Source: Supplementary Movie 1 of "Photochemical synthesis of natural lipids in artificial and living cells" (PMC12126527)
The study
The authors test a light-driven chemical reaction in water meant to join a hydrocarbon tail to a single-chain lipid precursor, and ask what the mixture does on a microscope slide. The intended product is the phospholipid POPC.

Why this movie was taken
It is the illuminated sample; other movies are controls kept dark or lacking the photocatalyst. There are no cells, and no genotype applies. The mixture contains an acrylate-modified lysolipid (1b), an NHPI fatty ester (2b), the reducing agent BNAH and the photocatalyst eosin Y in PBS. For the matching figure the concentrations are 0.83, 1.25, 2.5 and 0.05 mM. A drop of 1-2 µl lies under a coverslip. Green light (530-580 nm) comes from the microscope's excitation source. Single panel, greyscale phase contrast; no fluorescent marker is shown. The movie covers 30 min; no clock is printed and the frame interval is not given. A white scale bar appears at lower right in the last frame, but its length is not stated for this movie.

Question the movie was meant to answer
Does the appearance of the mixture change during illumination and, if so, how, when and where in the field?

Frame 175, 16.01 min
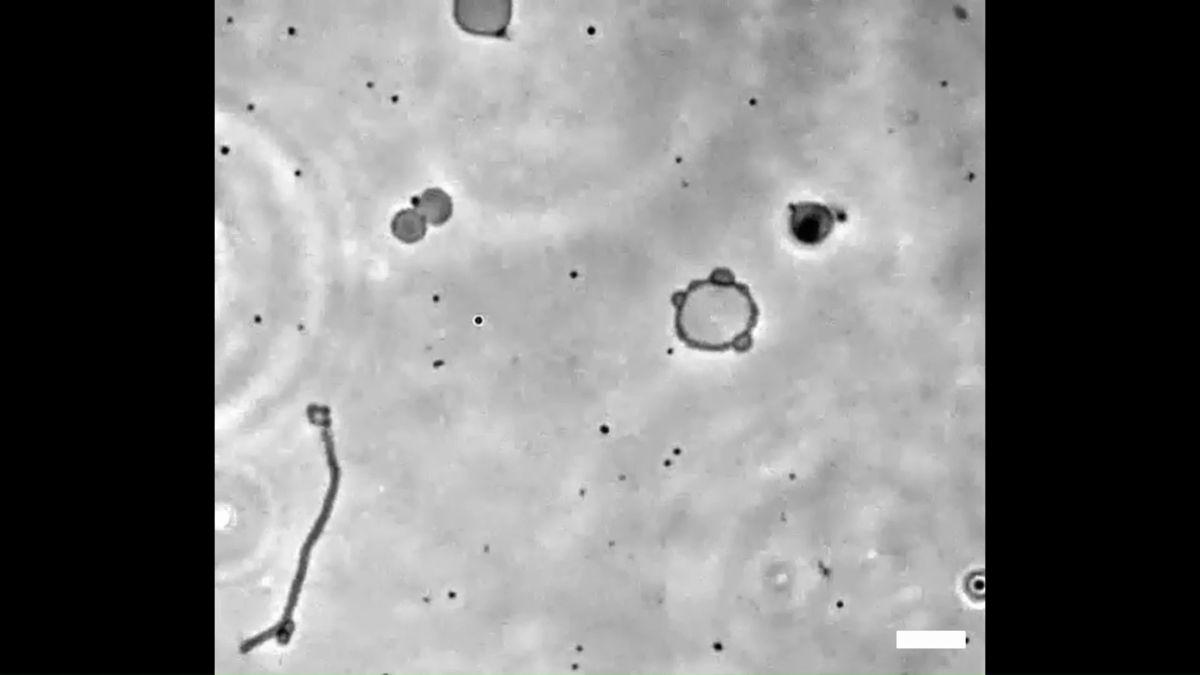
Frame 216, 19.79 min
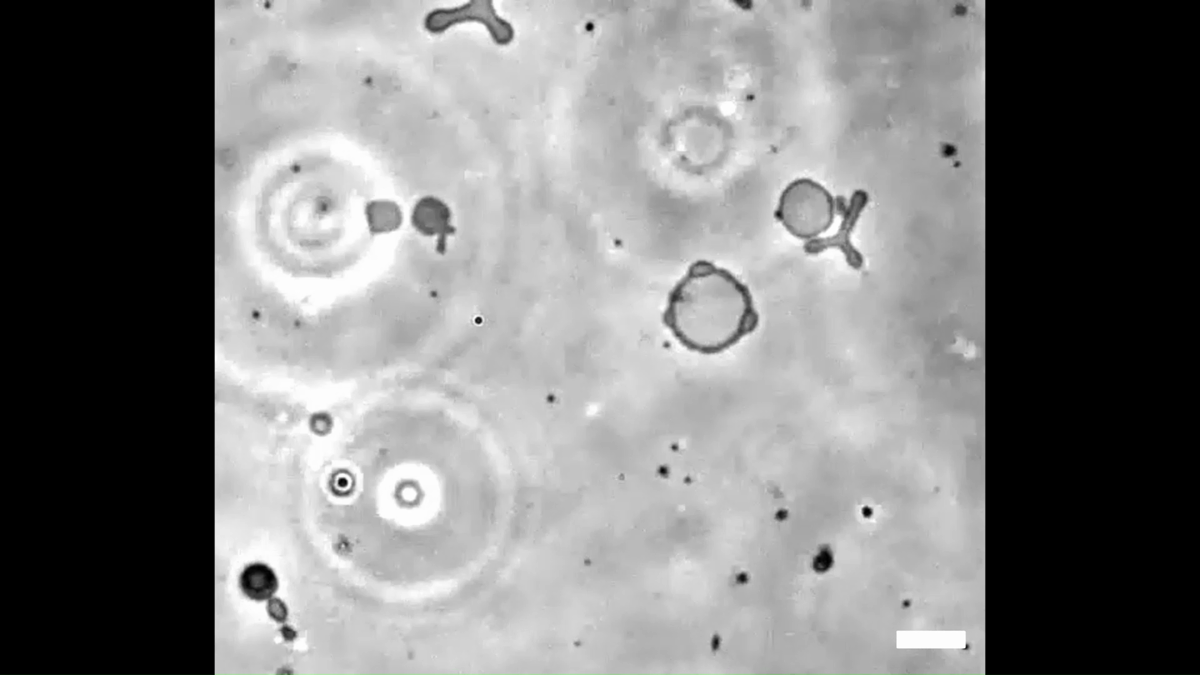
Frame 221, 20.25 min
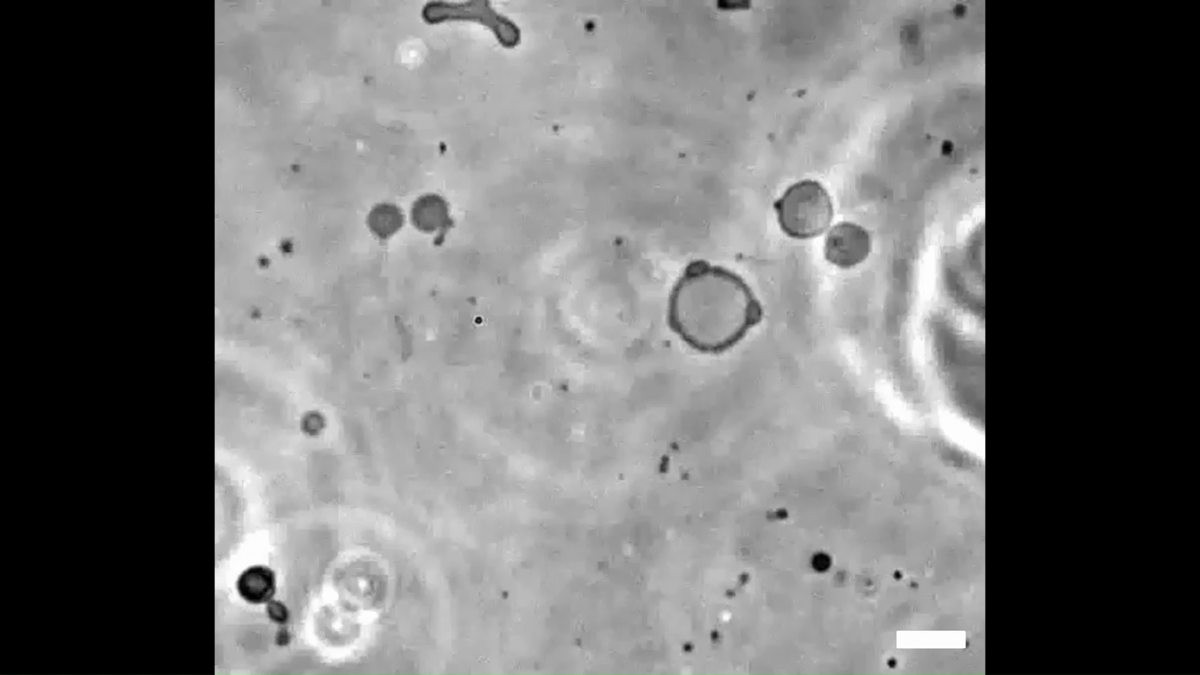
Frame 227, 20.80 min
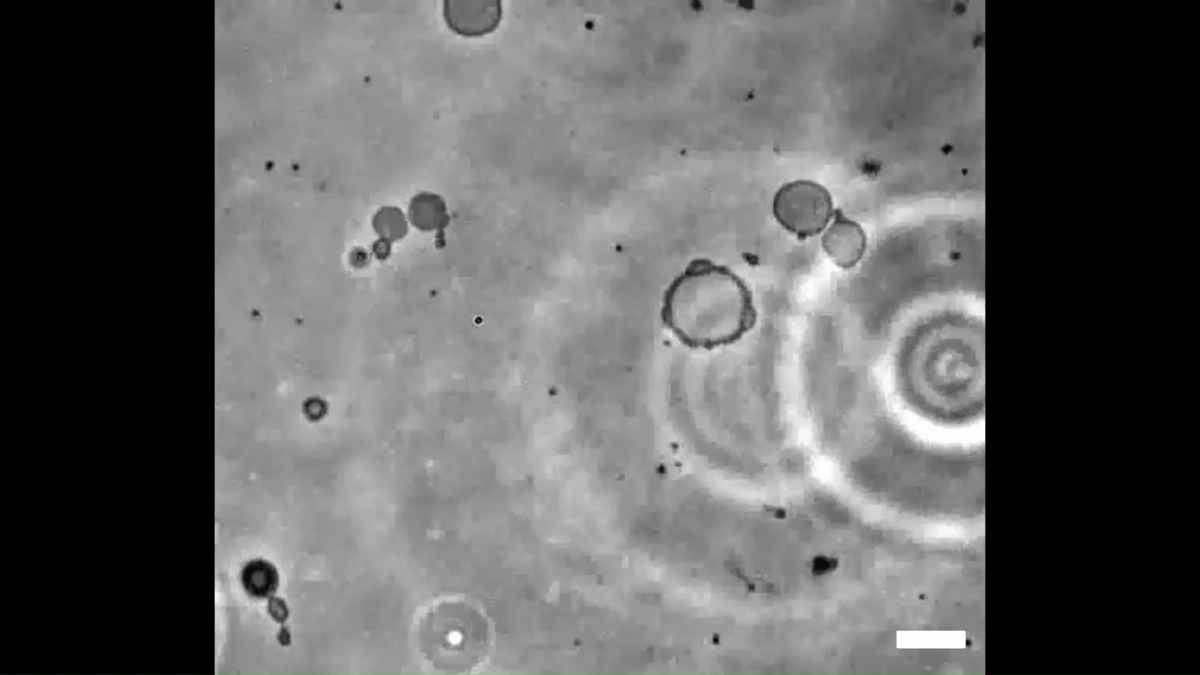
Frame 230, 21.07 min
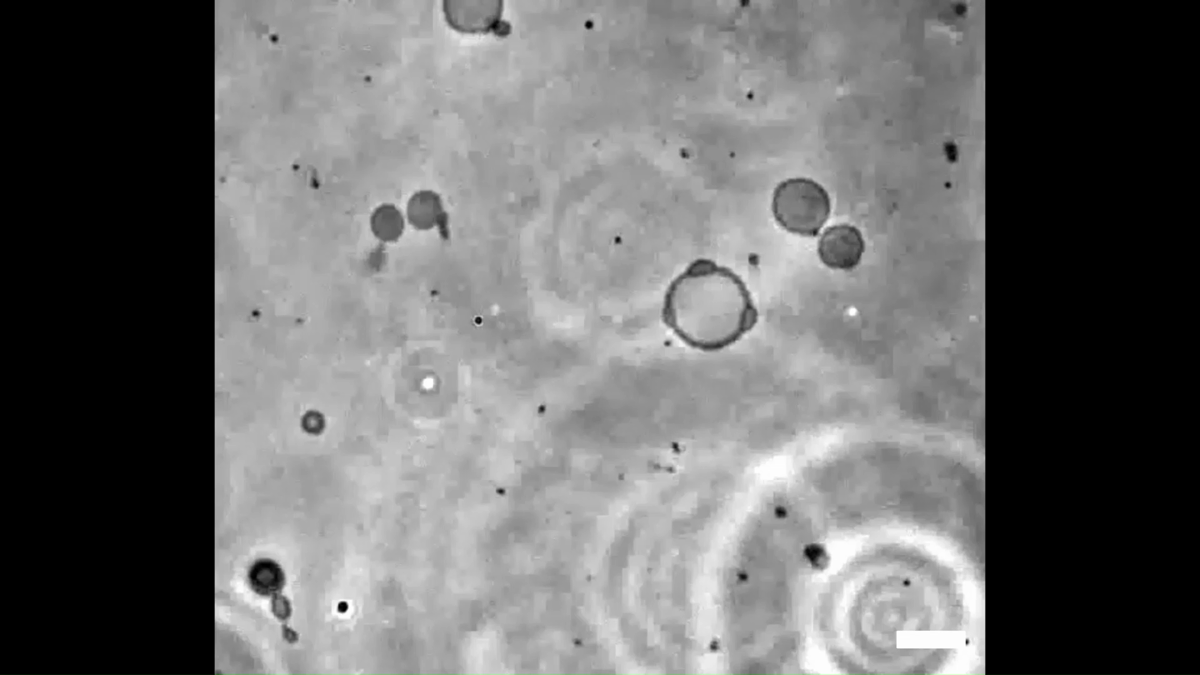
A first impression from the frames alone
Three-armed starfish shapes recur at three sites within one time window, then are not noted again. Seen: three separate bodies show branched, often three-armed shapes between about 14.5 and 20.4 min. The last two relax about 20 s apart. No comparable starfish is seen in the final 9.5 min, although the bodies stay deformable. Known: starfish vesicles can arise from changes in reduced volume and leaflet area difference. Inference: a drop-wide drift in lysolipid to POPC ratio, leaflet asymmetry or osmolarity may carry the bodies through a temporary starfish regime. The shape would then act as an unlabelled readout of reaction progress. Three bodies are few, so coincidence is possible.

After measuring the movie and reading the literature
Some newborn lipid vesicles flip into starfish shapes
In one movie, three lipid vesicles made by a light-driven reaction flip back and forth between round and branched outlines around minutes 14 to 20 and then stay round, but branched vesicles also occur outside that window and in the dark, so the shape does not report how far the reaction has gone.

No replicate drop, composition, volume or light-dose record exists in this material, so the cause of the shape changes is untested. The one replication check available came out against a general rule: of the two other movies with clear branched vesicles, neither shows the flipping described here.

What is seen is this. In one movie, 3 of 3 named bodies deform between about 14 and 20 min. The left body is three-armed in f158, f177-179, f181, f191-192, f194-203 and f206-207; the neighbour of the former egg-shaped body is Y-shaped in f197-218; the top body is bent through most of f177-222 but is cut by the frame, so only two of three are clearly three-armed. Solidity agrees: 0.67-0.79 against 0.97 for the left body, and a median fall from 0.94 to 0.79 and back for the top body. None forms a starfish again in the last 9.5 min.

The first reader missed that all three flip back to round and branch again, often within one frame (7, 7 and 4 transitions at f188-227). For the left body, projected area barely changes and a rough tube estimate suits a flattened disc better than a sphere; the right body fits this poorly. I infer vesicles with spare membrane moving between disc and starfish, shapes that leaflet-area-difference models both produce.

The window is leaky. The first large body is lobed at f49-50. In Movie 3 a vesicle goes from arms to thin tubes while a round one beside it stays round. In Movie 6 lobed bodies persist without light. Branched form therefore needs no ongoing illumination and follows no common order, and the reaction-progress readout is not supported.

Some evidence favours a shared drift. Five of about eight sizeable bodies lose elongated or lobed form within about 2.6 min: the three named, a small four-lobed body and a worm that collapses. Three others do not keep that timing. Left and top flips coincide slightly above chance (p 0.02-0.03, uncorrected), while the other two pairs do not. Background brightness also correlates with state (r 0.34-0.43), so slow trends are not excluded.

The source paper shows a starfish frame of this very pair in Fig 3i and the worm and four-lobed body in Supplementary Fig 16A, describing growth, tubulation, budding and division. The authors told a reviewer they had no evidence of novel shapes. What remains new is small: repeated flips in three vesicles of one drop, not analysed in what I read.

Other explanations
1) Drop-wide drift (lysolipid:POPC, leaflet asymmetry, osmolarity) through a temporary starfish regime: about 25%. For: five of about eight bodies round off within 2.6 min; left-top co-flipping in 1 of 3 pairs (p 0.02-0.03 uncorrected). Against: 2 of 3 pairs show no co-flipping; lobes at f49-50; Movie 3 runs the other way, arms to thin tubes, beside an unchanged round vesicle; Movie 6 keeps lobes in the dark. Bulk POPC plateaus by about 60-120 s (Fig 3c), only suggestive because the slide geometry differs.
2) Coincidence and post-hoc choice of window: about 15%. One drop, three bodies, window chosen after viewing. Compatible with independent flips.
3) Orientation or tumbling: about 4%. For: single-plane projection; some rods could be discs on edge. Against: intermediate triangular outlines (f189, f196, f204, f218) and in-focus arms.
4) Focus, compression or splicing artefact: about 1%. Against: no duplicates; neighbours stay unchanged and in focus while one body changes. Background brightness correlates with state (r 0.34 left, 0.43 top), probably a slow trend; a light-dose effect is untested.

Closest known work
Nearest opened: PMC12126527 (source, passages and Fig 3): same vesicles and a starfish frame; left over as new are only the repeated flips and their timing. PMC13108887 (opened, passages): area-difference-elasticity model with discocytes and stable three-, four- and six-armed starfish; same shapes, but simulated steady states, no flips. PMC6336860 (opened, passages): budding and division of giant vesicles while phospholipid is made in situ; pear and bud shapes, no starfish match. PMC9224789 (opened; searches for starfish, star- and branched gave no match): review of vesicle deformation. PMC6096984 (abstract only): light-triggered reversible budding with a photoswitch. PMC6336818 (abstract only): earlier de novo phospholipid membranes. Classic experimental starfish vesicles are recalled, not tested here.

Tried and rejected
Duplicate/splice test: none. First segmentation gave no output; redone on crops, where it merges touching bodies and out-of-focus rings, so states were also scored by eye, unblinded. Synchrony: 1 of 3 pairs nominally above chance, uncorrected. Brightness versus state: r 0.34-0.43, not separated from trend. Tube-model area: favours a disc over a sphere for the left body, inconsistent for the right. Two Movie 6 crops missed the intended bodies and were not used; one Movie 6 body was followed at every third frame, so brief flips there could be missed. Four literature searches found no report of disc-starfish flipping during in situ lipid synthesis; weak evidence of absence.

